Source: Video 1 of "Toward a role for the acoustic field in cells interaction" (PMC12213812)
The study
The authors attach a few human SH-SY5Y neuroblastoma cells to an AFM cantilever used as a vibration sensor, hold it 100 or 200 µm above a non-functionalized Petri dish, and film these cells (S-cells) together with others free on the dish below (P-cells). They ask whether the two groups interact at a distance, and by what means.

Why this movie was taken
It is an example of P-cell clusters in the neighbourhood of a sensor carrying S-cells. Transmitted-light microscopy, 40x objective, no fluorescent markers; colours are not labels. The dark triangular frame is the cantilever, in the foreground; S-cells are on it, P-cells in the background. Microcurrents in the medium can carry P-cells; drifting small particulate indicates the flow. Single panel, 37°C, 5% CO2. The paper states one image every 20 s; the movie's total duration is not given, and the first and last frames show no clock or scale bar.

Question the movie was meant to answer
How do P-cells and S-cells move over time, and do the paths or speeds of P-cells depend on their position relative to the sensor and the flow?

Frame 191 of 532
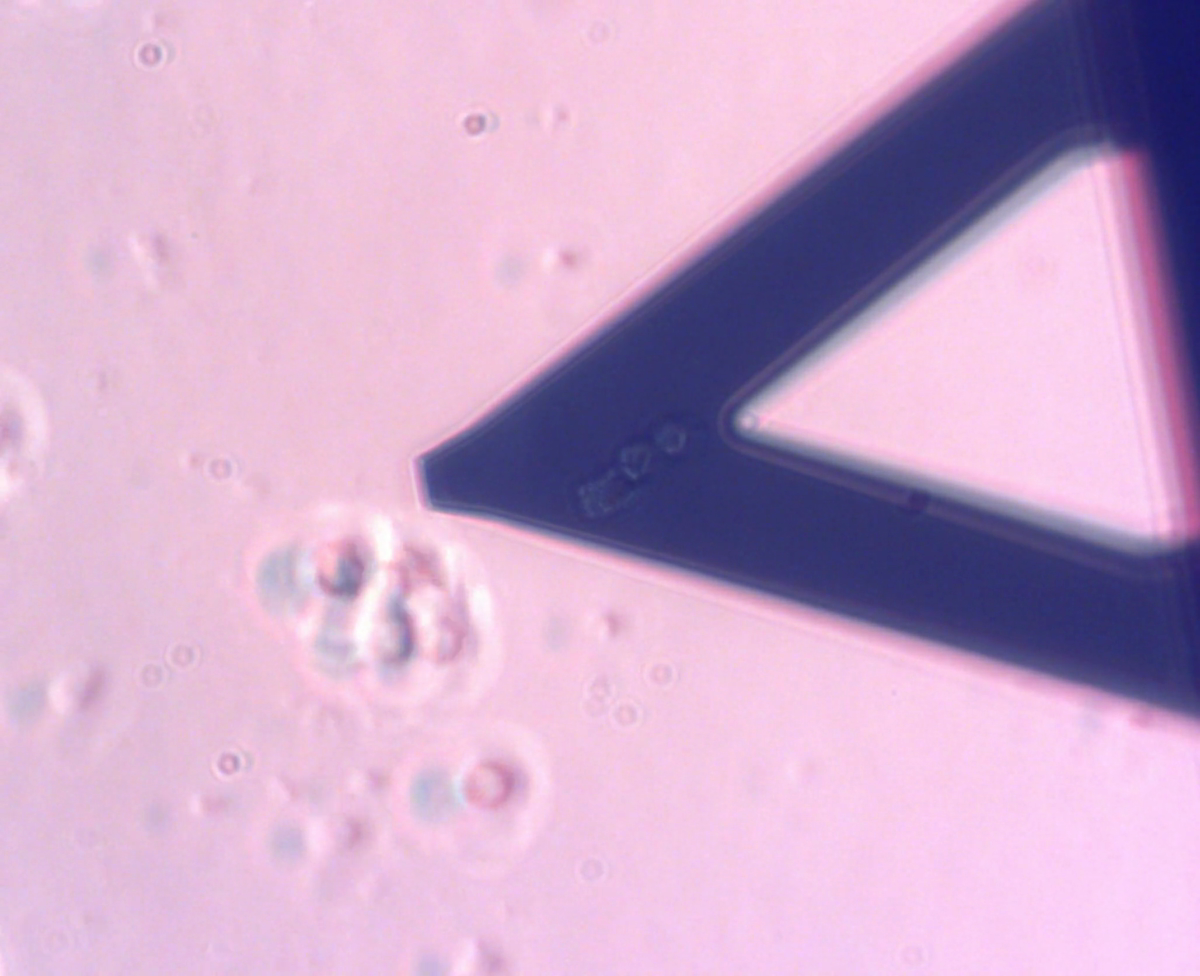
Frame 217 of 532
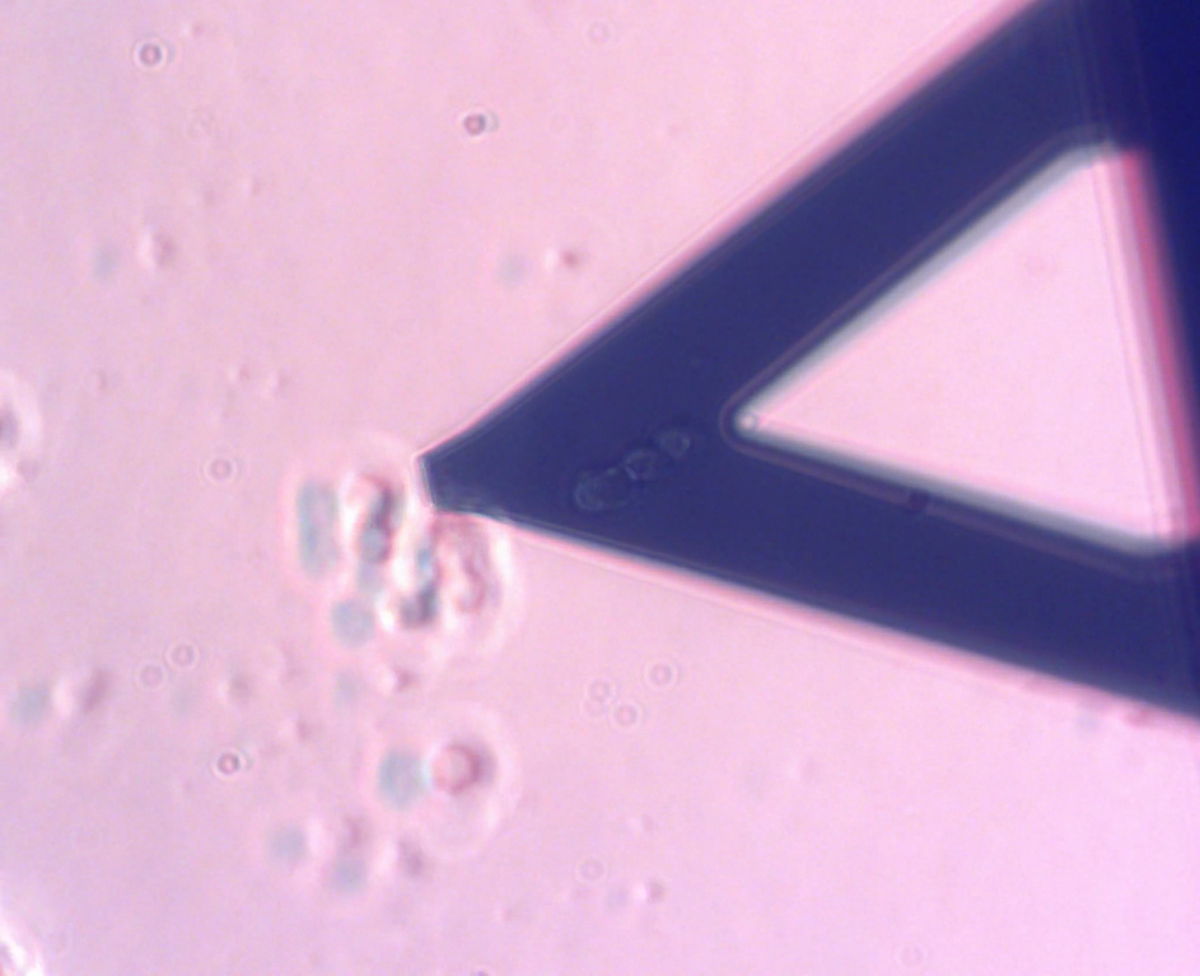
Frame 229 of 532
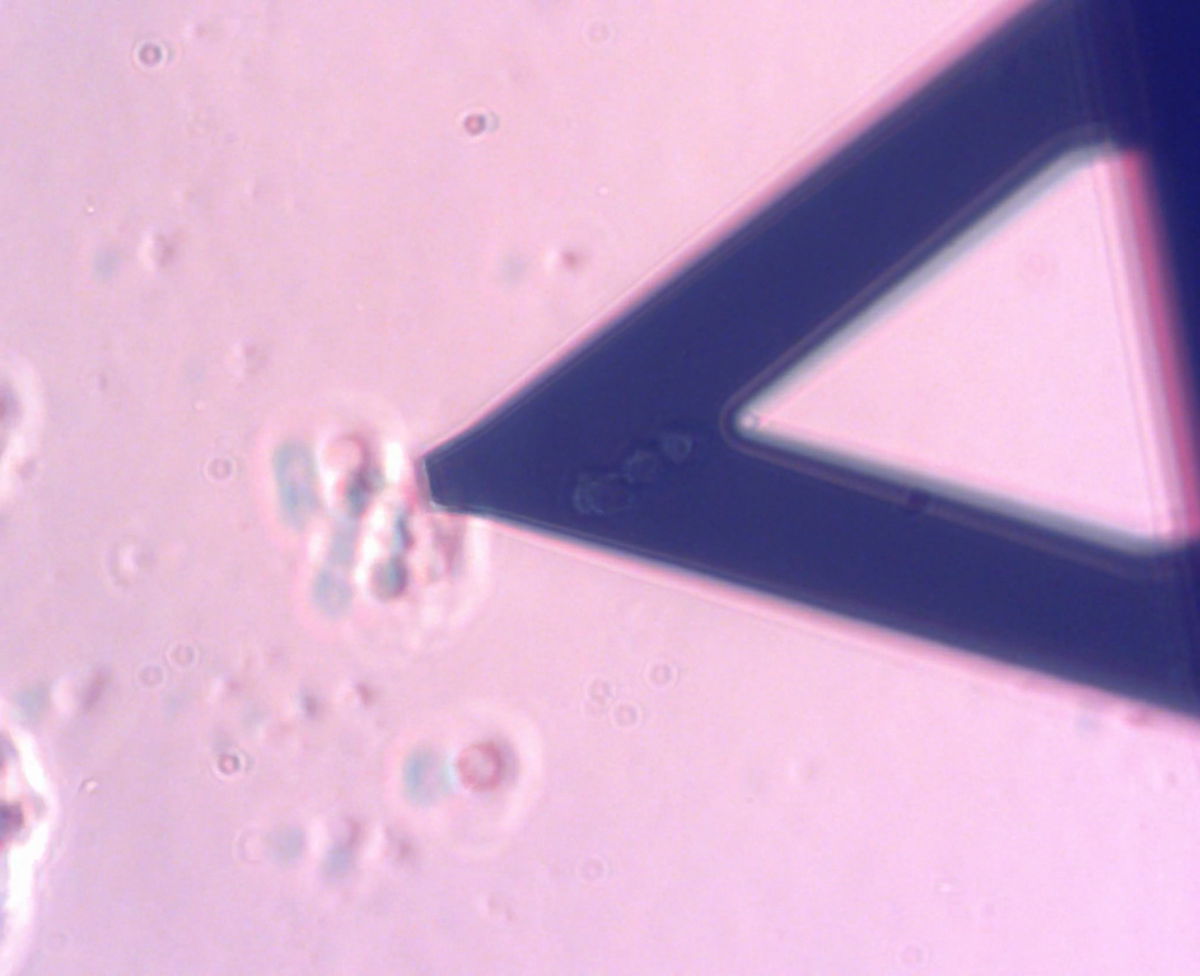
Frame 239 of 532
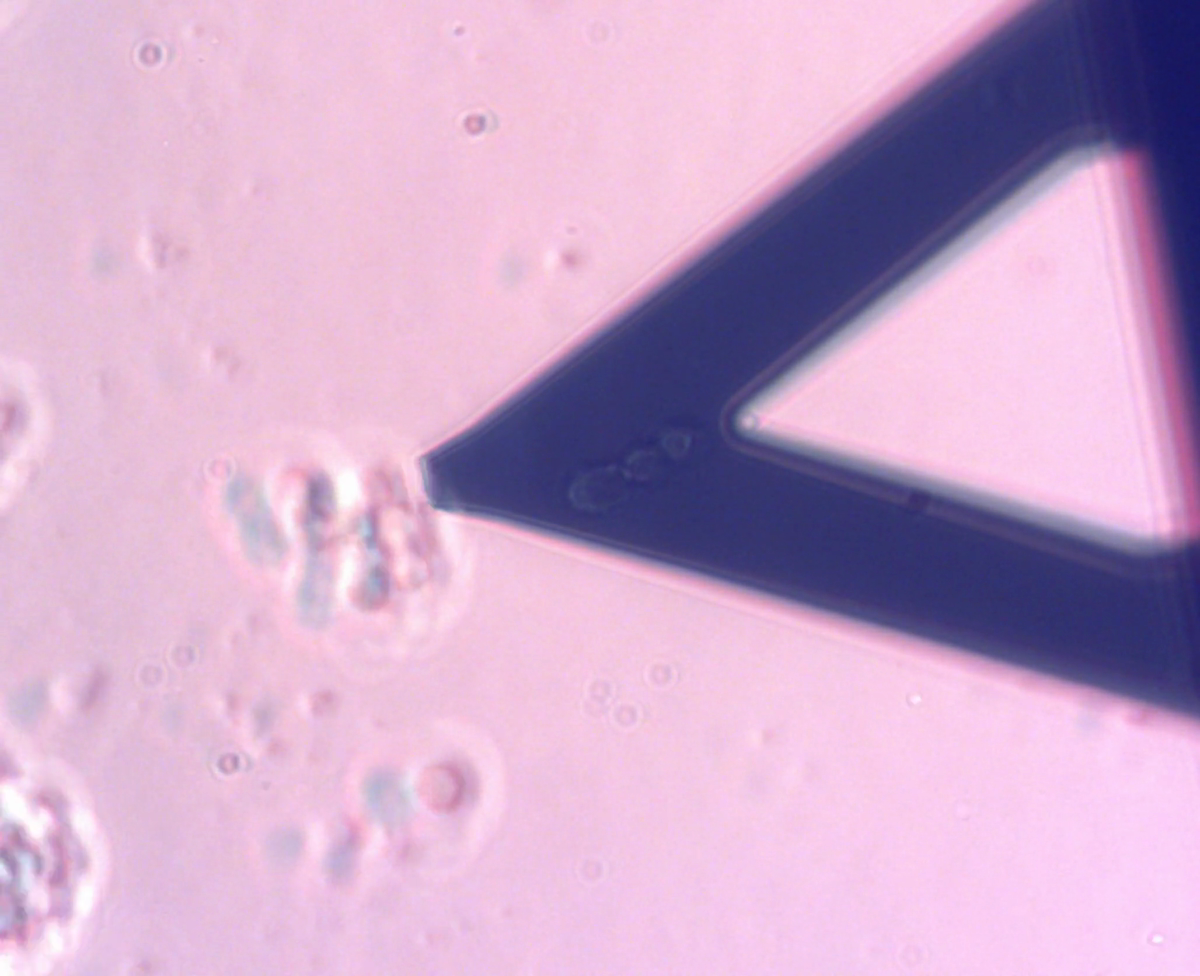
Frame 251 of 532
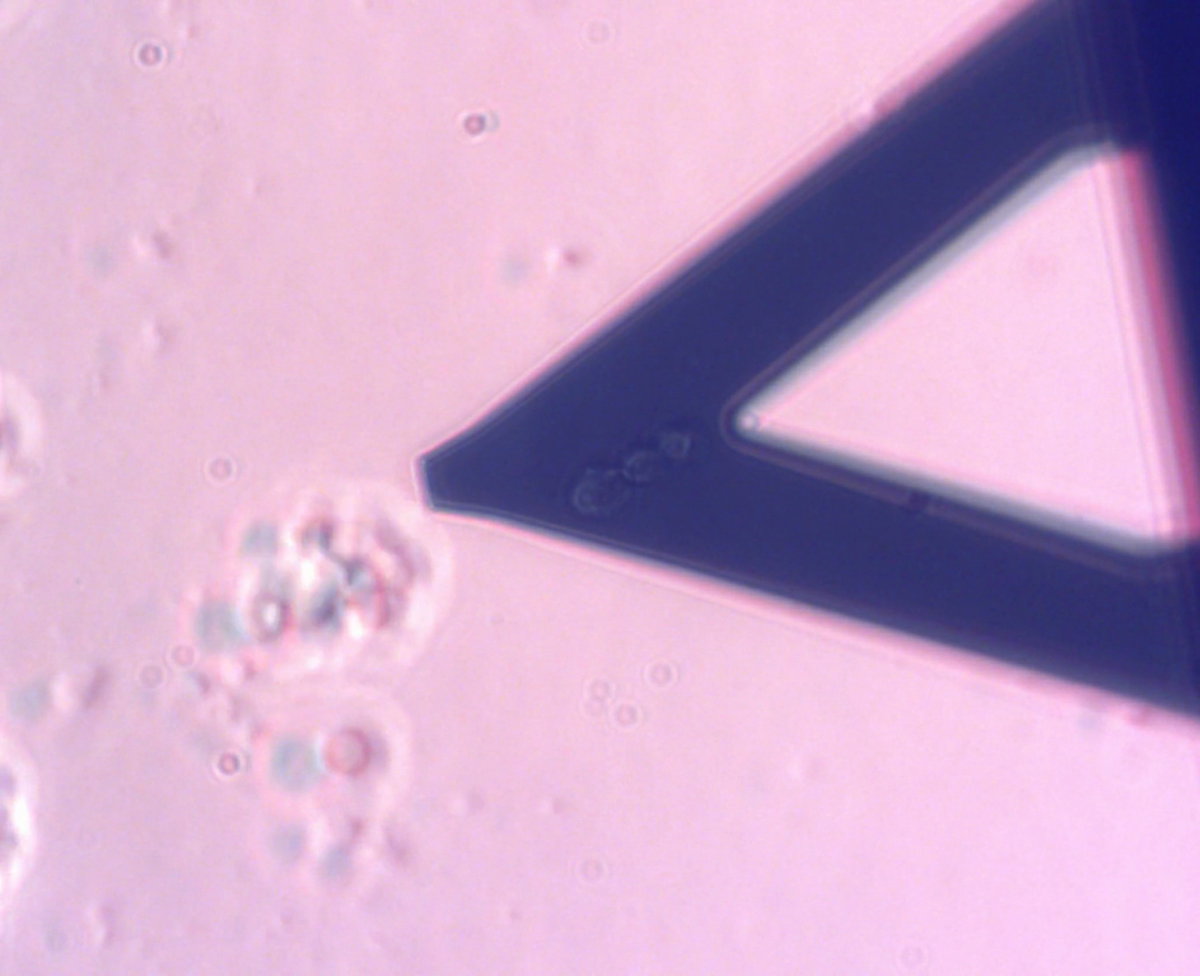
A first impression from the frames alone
The P-cell clump keeps returning to the sensor tip for much of the movie, while a far-edge P-cell stays nearly parked. Seen: from about frame 191 the aggregate stays within roughly one to two of its own diameters of the tip. It approaches, turns away and returns several times (near it around 204-229, 272-285, 308, 379-425 and 470-531). Notes judged each approach alone and found no capture, but the long residence is itself unexplained. From about frame 303 a far-edge P-cell stays in nearly the same place while the clump moves repeatedly. Inference: the clump could be held in a recirculating eddy below the tip, sit on a weak dish tether, or be biased toward the sensor. Differences in size and adhesion are confounds.

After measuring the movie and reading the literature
Cell clump loiters near the sensor tip
In this one movie a single clump of neuroblastoma cells wanders beside the tip of a cell-carrying sensor for about two thirds of the recording, as the authors already report, and the movie alone cannot tell attraction from weak sticking to the dish, because other cells and debris far from the sensor stay put as well.

The tests that would decide this, a bare sensor, dead S-cells or a sensor moved mid-recording, cannot be run on these files. What follows concerns one clump in one movie.

The observation holds. From frame 191 to 531 the clump's centre stays 56-173 pixels from the tip, median 104, roughly within one of its own diameters. It comes close near frames 225, 282, 310 and 402 and withdraws between. Late on it overlaps the tip's upper side, but it was not seen beneath the S-cells (median gap about 279 pixels). The far-edge P-cell stays parked, with a scatter of about 6 pixels.

Parking is not special to that cell. A lone P-cell, two pieces of debris and an edge object also sat still 322-406 pixels from the tip. Yet the medium was moving: 89% of 142 free-debris tracks went upward in the left field. Something holds cells and debris there without nearness to the sensor; weak adhesion to the dish is my inference, in line with the Methods. These objects barely moved while the clump roamed, so the comparison is imperfect.

Evidence on attraction is mixed. Against it, shuffling the clump's own steps gives the same mean distance from the tip (P = 0.44-0.57), though this null fixes the end point. The restoring trend toward the S-cells is absent (P = 0.35). For it, walks with a free end stay so close in only 3-6% of runs, and there is a weak pull-back toward the tip (P about 0.02-0.03 at one step size, 0.049 and 0.0665 at others). The cantilever hides part of the clump, which may bias this.

The clump is not simply carried: it moved with the debris in 8 of 17 blocks, against it in 7, neither in 2. Two of its four retreats involve approach to, or merger with, the lone P-cell, but four of the seven against-flow blocks do not. No complete eddy was found, though tracks near the tip are few.

In Video_2 the lower-left clump stays 226-365 pixels away, while an upper clump does overlap the sensor arm.

The paper reports this event: the legend of Supplementary Figure 2 says the merged cluster 'lingers in the immediate vicinity of the sensor' and cites this movie; the image could not be opened. Only the measurements are added. Weak dish contact with merging is my preferred cause, at about one in two; attraction remains open.

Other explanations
(1) Attraction to the S-cells or sensor, as the authors hold: about 0.2. For: long residence, 3-6% free-walk result, against-flow motion in 7 of 17 blocks, weak tip-centred restoring trend, Video_2's upper clump, and the stated bare-sensor control. Against: mean distance equals that of shuffled steps; no restoring trend toward the S-cells (P = 0.35). With the sensor 100-200 um above the dish, the lateral wander should change the 3D distance little (inference; no scale bar).
(2) Closed eddy at the tip: about 0.05. Debris runs left below the sensor, then up on the left; no complete return loop was found. But downward tracks exist: 27% of 15 at x 0-150, y 250-450; 29% of 14 at x 300-500, y 650-976; 1 of 3 at x 300-500, y 450-650. Only 8 tracks lie within 200 px of the tip, so a small eddy is not excluded.
(3) Slow-flow shelter near the tip: about 0.10. Median debris speed is 10.1, 8.8, 9.3, 9.6 px/frame at 0-200, 200-300, 300-400, 400-700 px (n = 8, 29, 37, 58), so no slow zone is seen, but the nearest ring is thin and heights are mixed.
(4) Chance in an undirected walk, without dish contact: about 0.15. Shuffled steps agree, but that null fixes the end point and uses the clump's own steps; free walks agree in only 3-6%, for a window and radius picked after the fact.
(5) Stage drift: unlikely; parked debris and the far-edge cell do not share the motion.

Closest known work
PMC12213812 (source, opened): nearest. Same movie, same lingering and merger; differs in crediting the S-cells and an acoustic field. Left as new: only the numbers (distances, step-shuffle test, debris flow, parked objects), no new phenomenon. PMC4607978 (passages opened): PC3 tumour-cell clusters in 3D gel coalesce in a way random aggregation does not explain, attributed to a diffusible attractant; differs in cell type, gel, no sensor. PMC10409706 (passages opened): GSKIP-knockout SH-SY5Y clones aggregate; nothing on distance. PMC5564330 (passages opened): neuroblastoma cells on a nanomotion cantilever; no free clusters in the passages seen. PMC7388971 (search result only): nanomotion review.

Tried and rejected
Not run, because no file allows it: bare sensor, dead S-cells, moved sensor. Threshold segmentation merged the clump with the lone cell and was replaced by mean-shift tracking. The far-edge mean-shift track hops at about 325-360 and 460-490, so its scatter was taken from detections. Image-correlation drift was unreliable and not used. Clump velocity against lone-cell or far-edge velocity: none of 24 comparisons clearly significant (smallest P about 0.05; correction: my first report misread one correlation coefficient, 0.017, as a P value). Block-wise clump against debris velocity: r about 0.09, P = 0.72 in both axes. An alignment test of clump steps toward the lone cell was not run, so the merger reading rests on viewing frames. No scale bar in the movie, so distances stay in pixels.

